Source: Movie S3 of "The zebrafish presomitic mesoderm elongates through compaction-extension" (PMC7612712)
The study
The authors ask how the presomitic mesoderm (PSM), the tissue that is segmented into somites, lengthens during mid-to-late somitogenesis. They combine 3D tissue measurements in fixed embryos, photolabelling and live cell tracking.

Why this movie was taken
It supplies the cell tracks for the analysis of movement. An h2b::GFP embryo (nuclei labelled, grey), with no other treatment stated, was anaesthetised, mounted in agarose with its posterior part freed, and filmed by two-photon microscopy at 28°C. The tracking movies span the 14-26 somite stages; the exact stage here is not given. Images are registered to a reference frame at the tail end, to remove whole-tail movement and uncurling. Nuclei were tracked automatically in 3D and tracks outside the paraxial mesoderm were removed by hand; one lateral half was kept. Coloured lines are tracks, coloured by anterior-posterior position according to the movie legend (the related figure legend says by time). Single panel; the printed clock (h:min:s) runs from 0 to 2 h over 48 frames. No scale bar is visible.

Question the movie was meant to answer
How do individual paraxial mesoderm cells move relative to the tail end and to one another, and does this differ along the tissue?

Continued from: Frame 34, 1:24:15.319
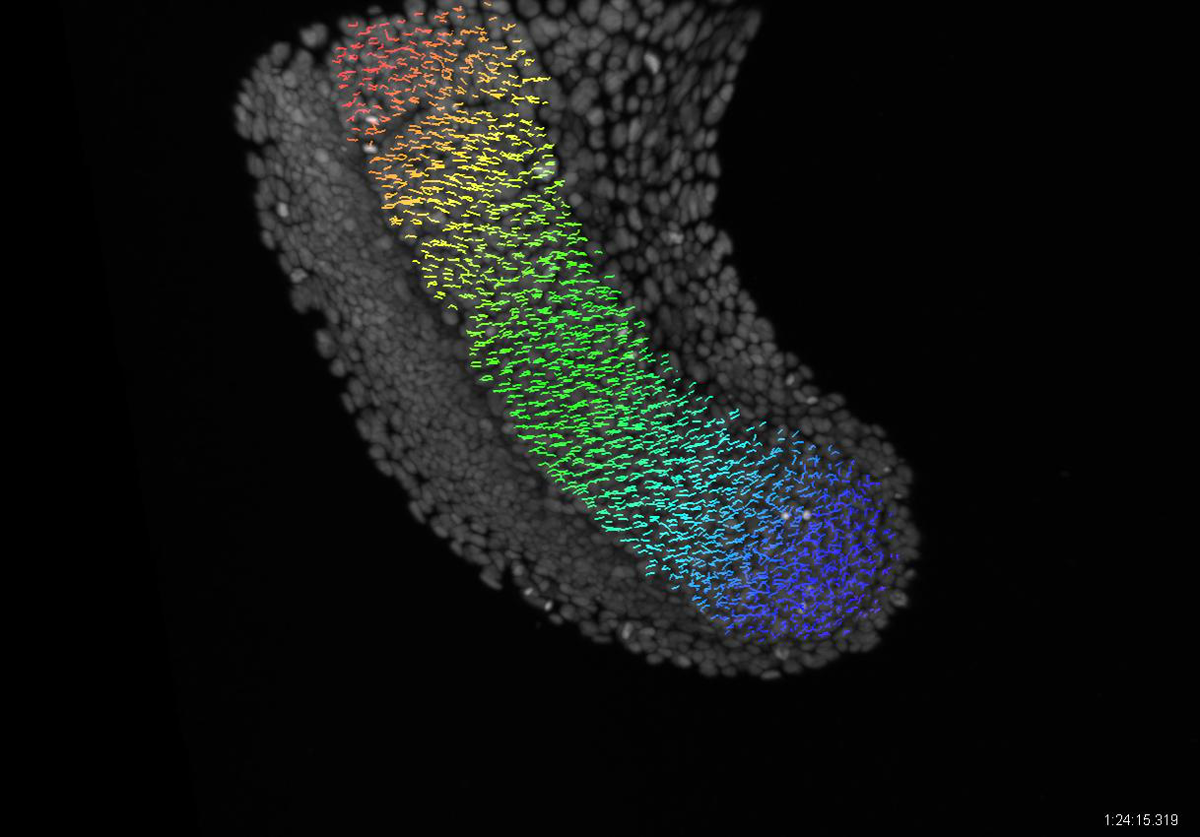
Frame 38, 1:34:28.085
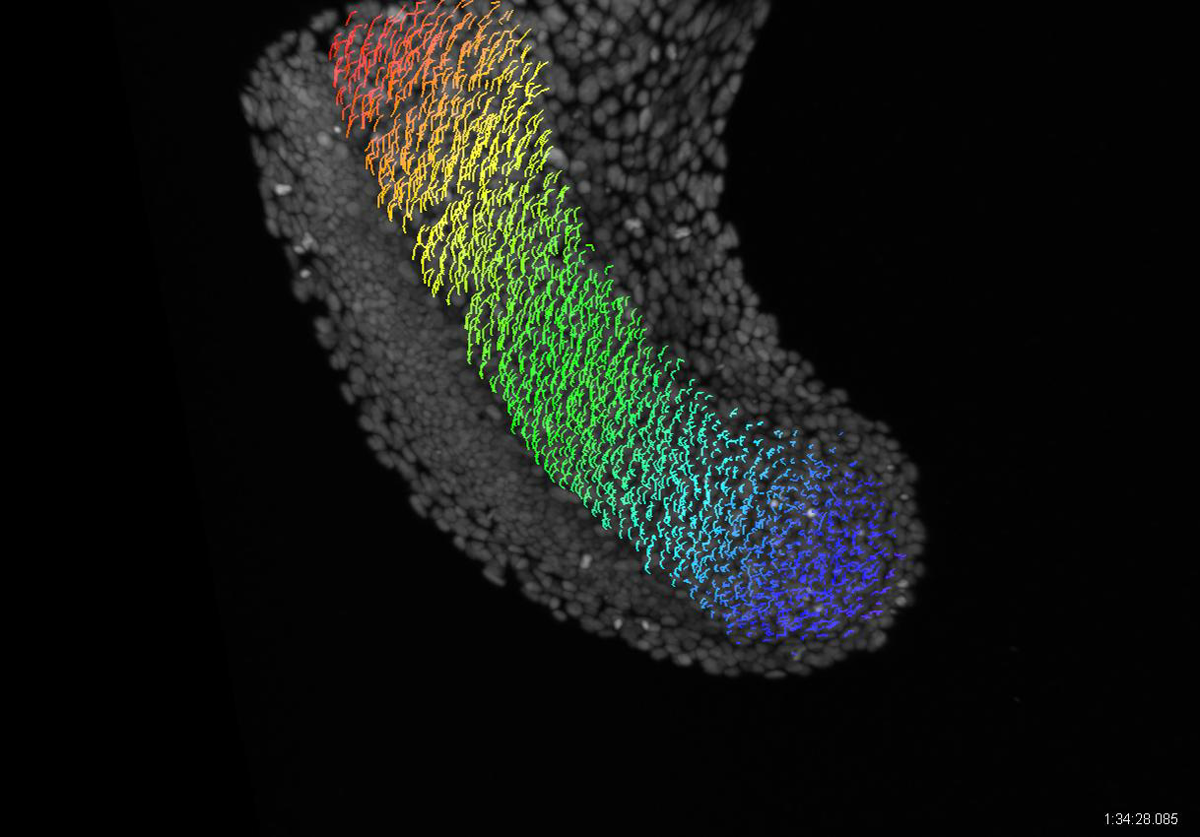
The paraxial mesoderm reversed again. Its dorsal sweep stalled for the first few minutes, then cells were carried anteriorly and finally turned ventrally, still as one cohesive body. Anterior cells shifted by a little over one nuclear diameter, and the shift shrank steadily toward the tip, which barely moved. The probable neural tube travelled anteriorly by a broadly similar amount, and ventral nuclei shifted the same way. Residual uncurling therefore probably dominates; modest lengthening of the whole tail could contribute, but the band has not clearly narrowed.

PSM neighbours stay aligned, whereas tailbud cells leave short tracks that still vary in direction, consistent with local mixing. A dorsal gap in the tracks about one block posterior to the first cleft is now easier to see, modestly strengthening the next-boundary reading.

The anaphase bodies beside the cleft faded within about five to eight minutes, as expected if chromatin decondenses, though depth could contribute. The dorsal-margin nucleus, condensed for nearly twenty minutes, formed a bar and then split into two separating bodies by about 1:29, a probable anaphase outside the PSM. The two compact tailbud spots moved apart from about one to two nuclear diameters without decondensing, so tissue around them is probably rearranging.

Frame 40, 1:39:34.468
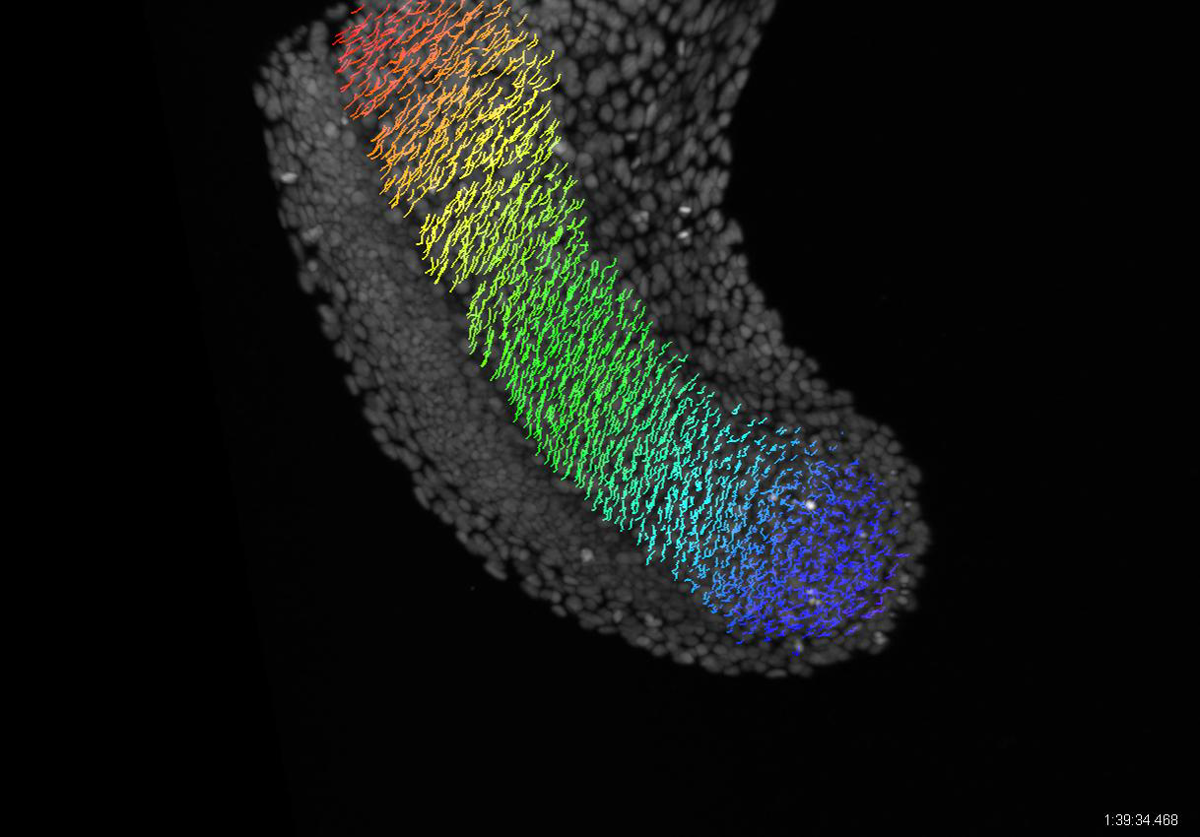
The paraxial mesoderm kept swinging as one cohesive body, anteriorly and ventrally, at a fairly steady pace. The earlier bends have largely dropped out of the trails, leaving anterior and mid-PSM neighbours with long, nearly parallel tracks. Probable neural tube and ventral nuclei moved the same way by about a nuclear diameter or less, and displacement still falls toward the tailbud, so residual tail motion remains the main explanation. The band keeps its width, giving no sign of convergence. Tailbud neighbours again differ in direction, consistent with local mixing.

The line one block behind the first cleft now shows as a dorsal notch with a fainter track-poor gap extending ventrally. Cells flank it without visibly crossing, which strengthens the next-somite-boundary reading. A further, shallow dorsal notch is visible about one block behind that.

In the ventral tissue, a condensed nucleus split within about 2.5 minutes into two separated bright bodies, a probable anaphase outside the PSM. The two compact tailbud spots stay about two nuclear diameters apart; one brightened while the other was unchanged, so neither is being cleared yet.

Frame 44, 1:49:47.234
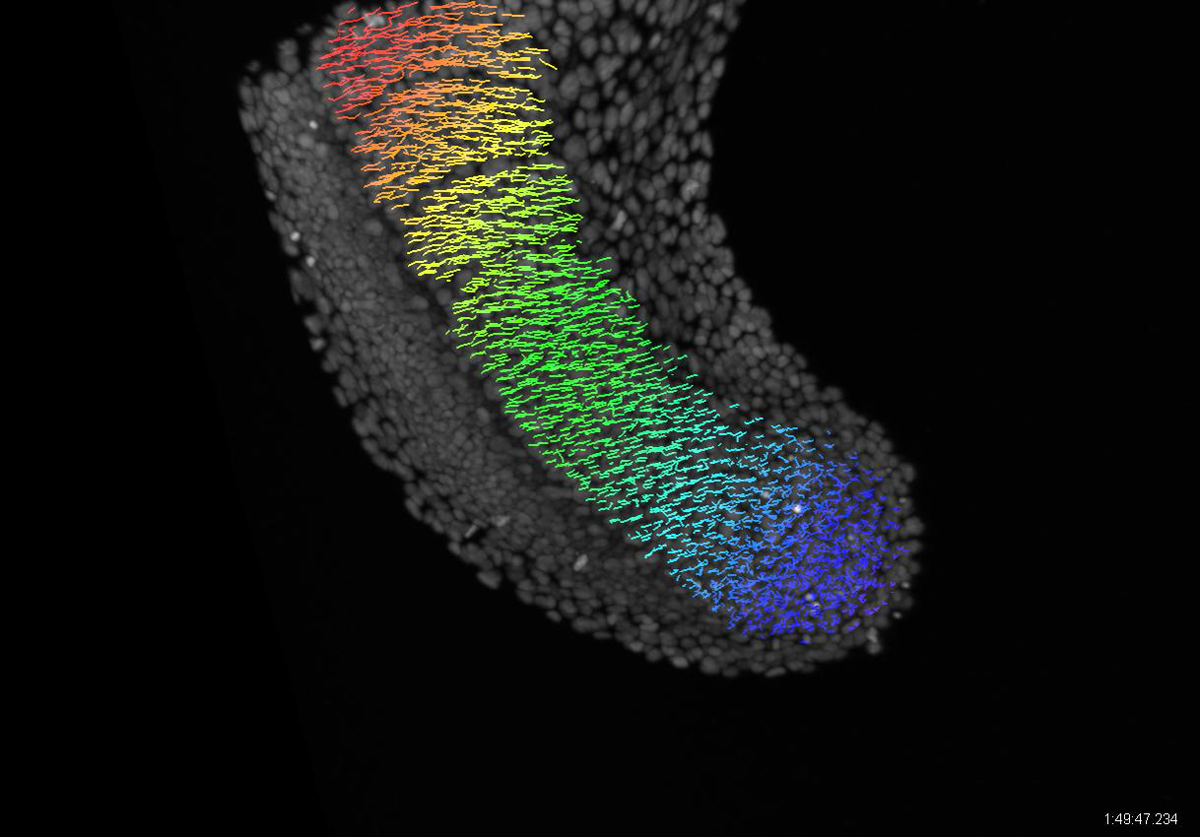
The paraxial mesoderm reversed again. Its anterior-ventral drift gave way at once to a dorsal sweep that continued through the whole interval, fastest in the middle, when cells moved nearly half a nuclear diameter within about 2.5 minutes. Long parallel tracks therefore record one shared swing of about ten minutes. Probable neural tube and ventral nuclei moved with the PSM, and the compact tailbud spots shifted dorsally too, by roughly half a nuclear diameter, so tail movement or registration explains this better than migration. The band has not clearly narrowed.

Anterior tailbud tracks share the sweep, while those nearer the tip still vary between neighbours, keeping local mixing plausible. With trails now running along the boundaries, the first cleft and the gap one block posterior both cross much of the band. A third dorsal notch, about one block further back, is now distinct, suggesting that segmentation is advancing posteriorly.

At the ventral margin of the PSM, a condensed nucleus split into two bright bodies aligned roughly along the body axis, a probable anaphase, then faded. The earlier ventral-tissue pair also faded within about five minutes, consistent with decondensation. Nearby, a rosette-like nucleus became a compact bar, probably a metaphase plate.

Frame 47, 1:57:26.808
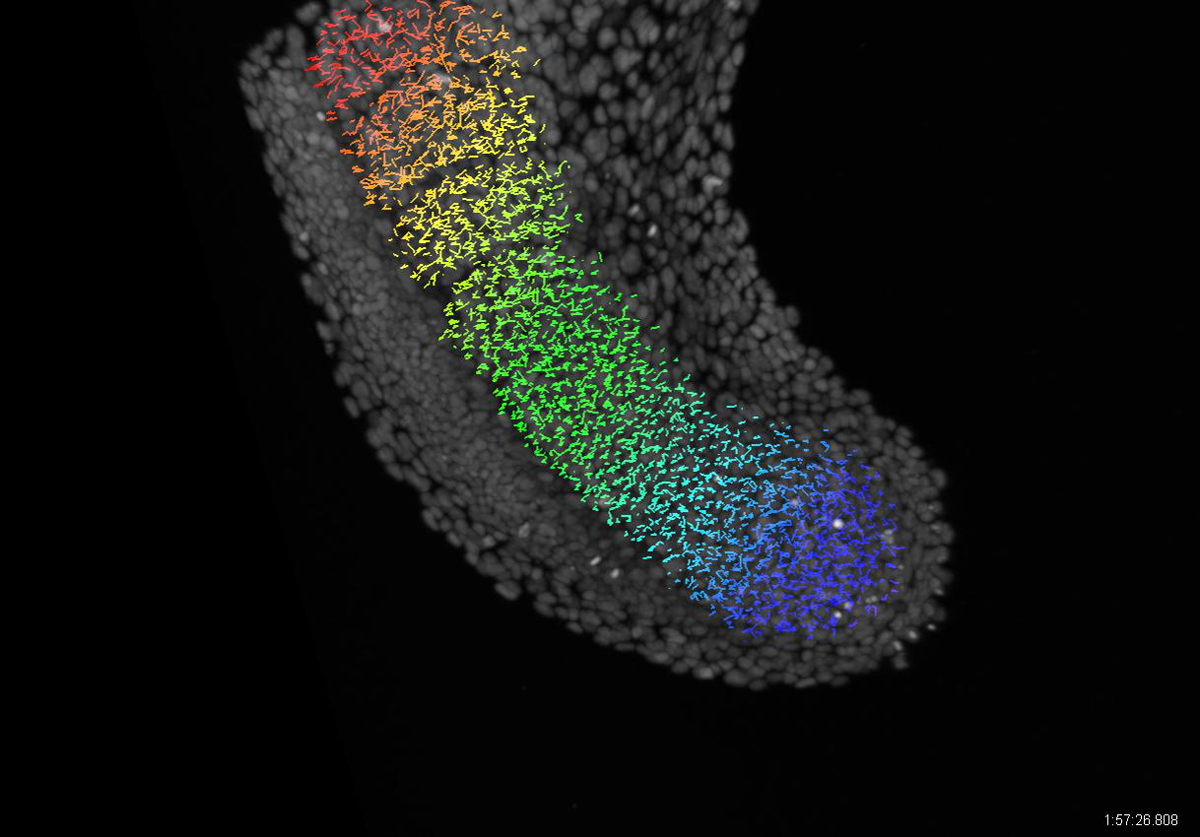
The paraxial mesoderm was carried dorsally once more, by nearly half a nuclear diameter to about 1:52, with the neural tube and ventral tissue moving alongside. After that the tracks stop reporting tissue movement. Nuclei throughout the tail, including the tip, drift back by about a third of a diameter by 1:55, then jump tailward by one and a half to two diameters in the last 2.5 minutes, and the tracks follow neither shift. The short kinks now spread through the anterior blocks, PSM and tailbud therefore probably come from failed registration or mislinked nuclei. They are not evidence that PSM cells have loosened, or that tailbud and PSM mix equally.

The boundaries remain: the dorsal notches at the first cleft, one block behind it and a further block back all persist, and the tracked band has not clearly narrowed.

In the ventral tissue, the compact bar split and its halves kept separating, confirming metaphase to anaphase. A condensed nucleus in the probable neural tube also split, another probable anaphase. The compact tailbud spots persist about two nuclear diameters apart, still favouring death.

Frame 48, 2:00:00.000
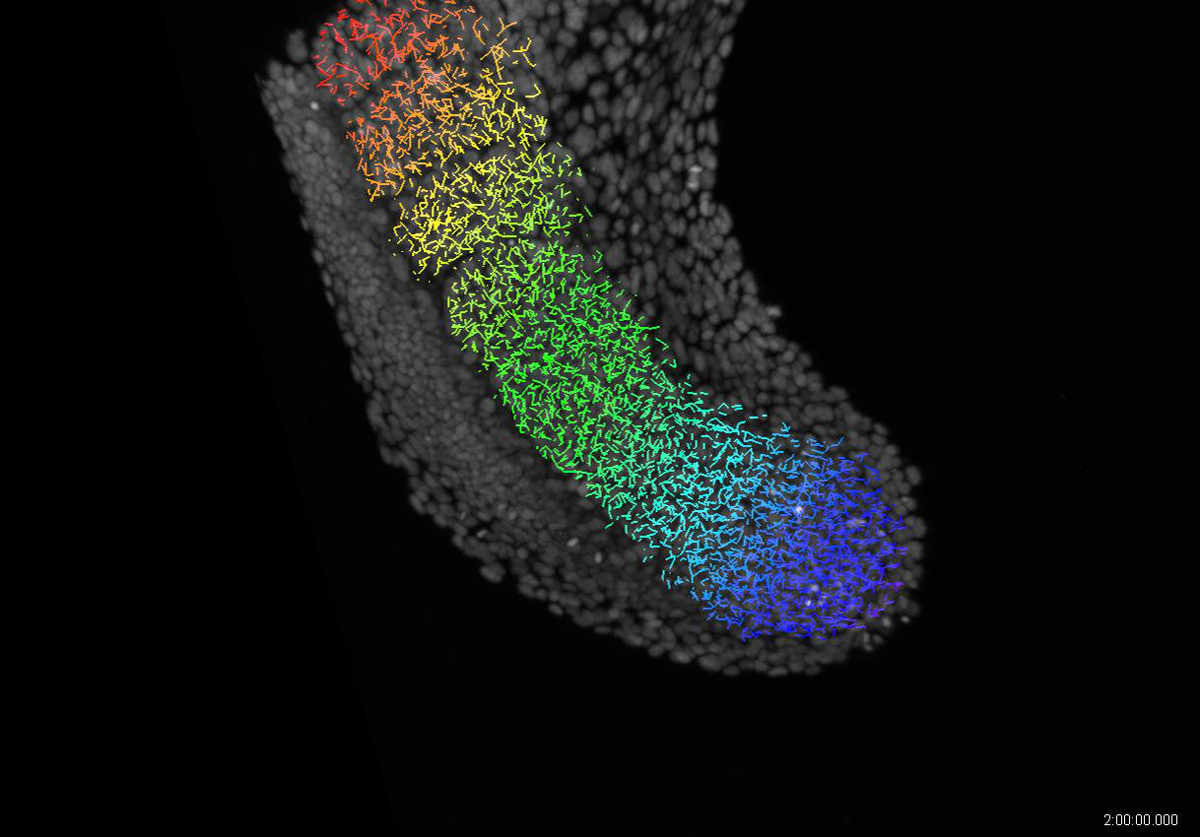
PSM cells suddenly leave longer, zigzag tracks whose directions differ between neighbours, but this probably isn't cells starting to mix. The change reaches the anterior blocks, PSM and tailbud together within 2.5 minutes, faster and more uniformly than a change in motility should spread. Meanwhile the compact tailbud spots shift anteriorly by about two nuclear diameters without the tracked band following, and the posterior neural tube and ventral nuclei return to within about half a diameter of where they lay five minutes earlier. The tailward jump was therefore an image offset now undone, and mislinked nuclei best explain the zigzags, so this interval cannot show neighbour exchange.

The tissue pattern survives: track-poor gaps at the first cleft and one block behind it cross much of the band, and a third, one block further back, is now obvious dorsally, supporting all three as somite boundaries. The band has not clearly narrowed.

The neural tube pair is slightly further apart, favouring division. The ventral anaphase pair is no longer distinct, through decondensation or depth change. The two compact tailbud bodies are still present after two hours, so clearance has not been seen.

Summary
The zebrafish tail adds paraxial mesoderm from the tailbud while the anterior PSM segments into somites. Throughout, PSM cells travelled with their neighbours as a cohesive body. Much of this motion was shared with neural tube and ventral nuclei and reversed repeatedly: anterior-ventral to about 0:23, dorsal by 0:36, anterior again by 0:41, then further swings to 1:52. Residual uncurling or imperfect registration explains these swings best. When they paused (1:19), PSM cells moved little and did not visibly change places.

Beneath the swings, anterior tissue was steadily left behind by the tip. From 0:03 to 1:24 the first cleft ended four to five nuclear diameters (about 14%) farther from the tailbud, while the band kept roughly its width. Rotation cannot change that distance, so lengthening is likely, though straightening could contribute. The cleft sharpened into a probable somite boundary, a second appeared one block posterior (1:19-1:40) and a third behind it (1:40-1:50). The scattered tracks after about 1:54 probably reflect failed registration and mislinked nuclei.

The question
The movie answers this partly. Relative to the tail end, paraxial cells are displaced anteriorly overall, generally more with distance from the tip (0:18, 0:48). PSM neighbours stay together, with no visible exchange or clear narrowing of the band, as expected where anterior PSM cells are caged by their neighbours (PMC11845790). Tailbud tracks are usually shorter and less aligned (0:18, 1:24), consistent with the mixing known from other work. However, at 1:19, when shared motion faded, PSM tracks were about as short and disordered as tailbud ones, so the contrast partly reflects less shared motion near the registered tip and a regional difference in mixing is not established. Tracks after 1:54 should be excluded. Projection hides movement in depth, and short trails hide net paths; subtracting local tissue motion from the 3D tracks is needed.

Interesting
1. Two compact chromatin bodies persist in the tailbud for all two hours. They flicker but never decondense, and drift from about one to two nuclear diameters apart after 1:24. They may be dying cells awaiting clearance, carried by rearranging neighbours (moderate confidence). Live annexin V, active caspase-3 staining and a phagocyte reporter would test this.

2. Divisions occur in neural tube, ventral and surface tissue, but also in or at the edge of the tracked tissue: anterior to the tailbud spots (1:01), at the first cleft (1:24) and at the ventral PSM margin (1:42). Few were seen in the PSM, but tracks cover the band and small plates are easily missed, so their contribution to lengthening is unknown. Untracked images, phospho-histone H3 counts and EdU would test it.

3. By 1:19 the first cleft had moved anteriorly by about five nuclear diameters, against three to four for adjacent neural tube and about two for ventral tissue. The PSM may therefore slide past its neighbours as well as being carried (moderate confidence; differences in depth could contribute); relative movement between tissues is known in younger tails (PMC11845790). The compact tailbud bodies also ended three to four diameters farther from the tip, so much of the lengthening may arise near the tailbud, through cell addition or mediolateral convergence hidden in this view (low confidence). Photolabelled stripes measured in 3D would separate the mechanisms.

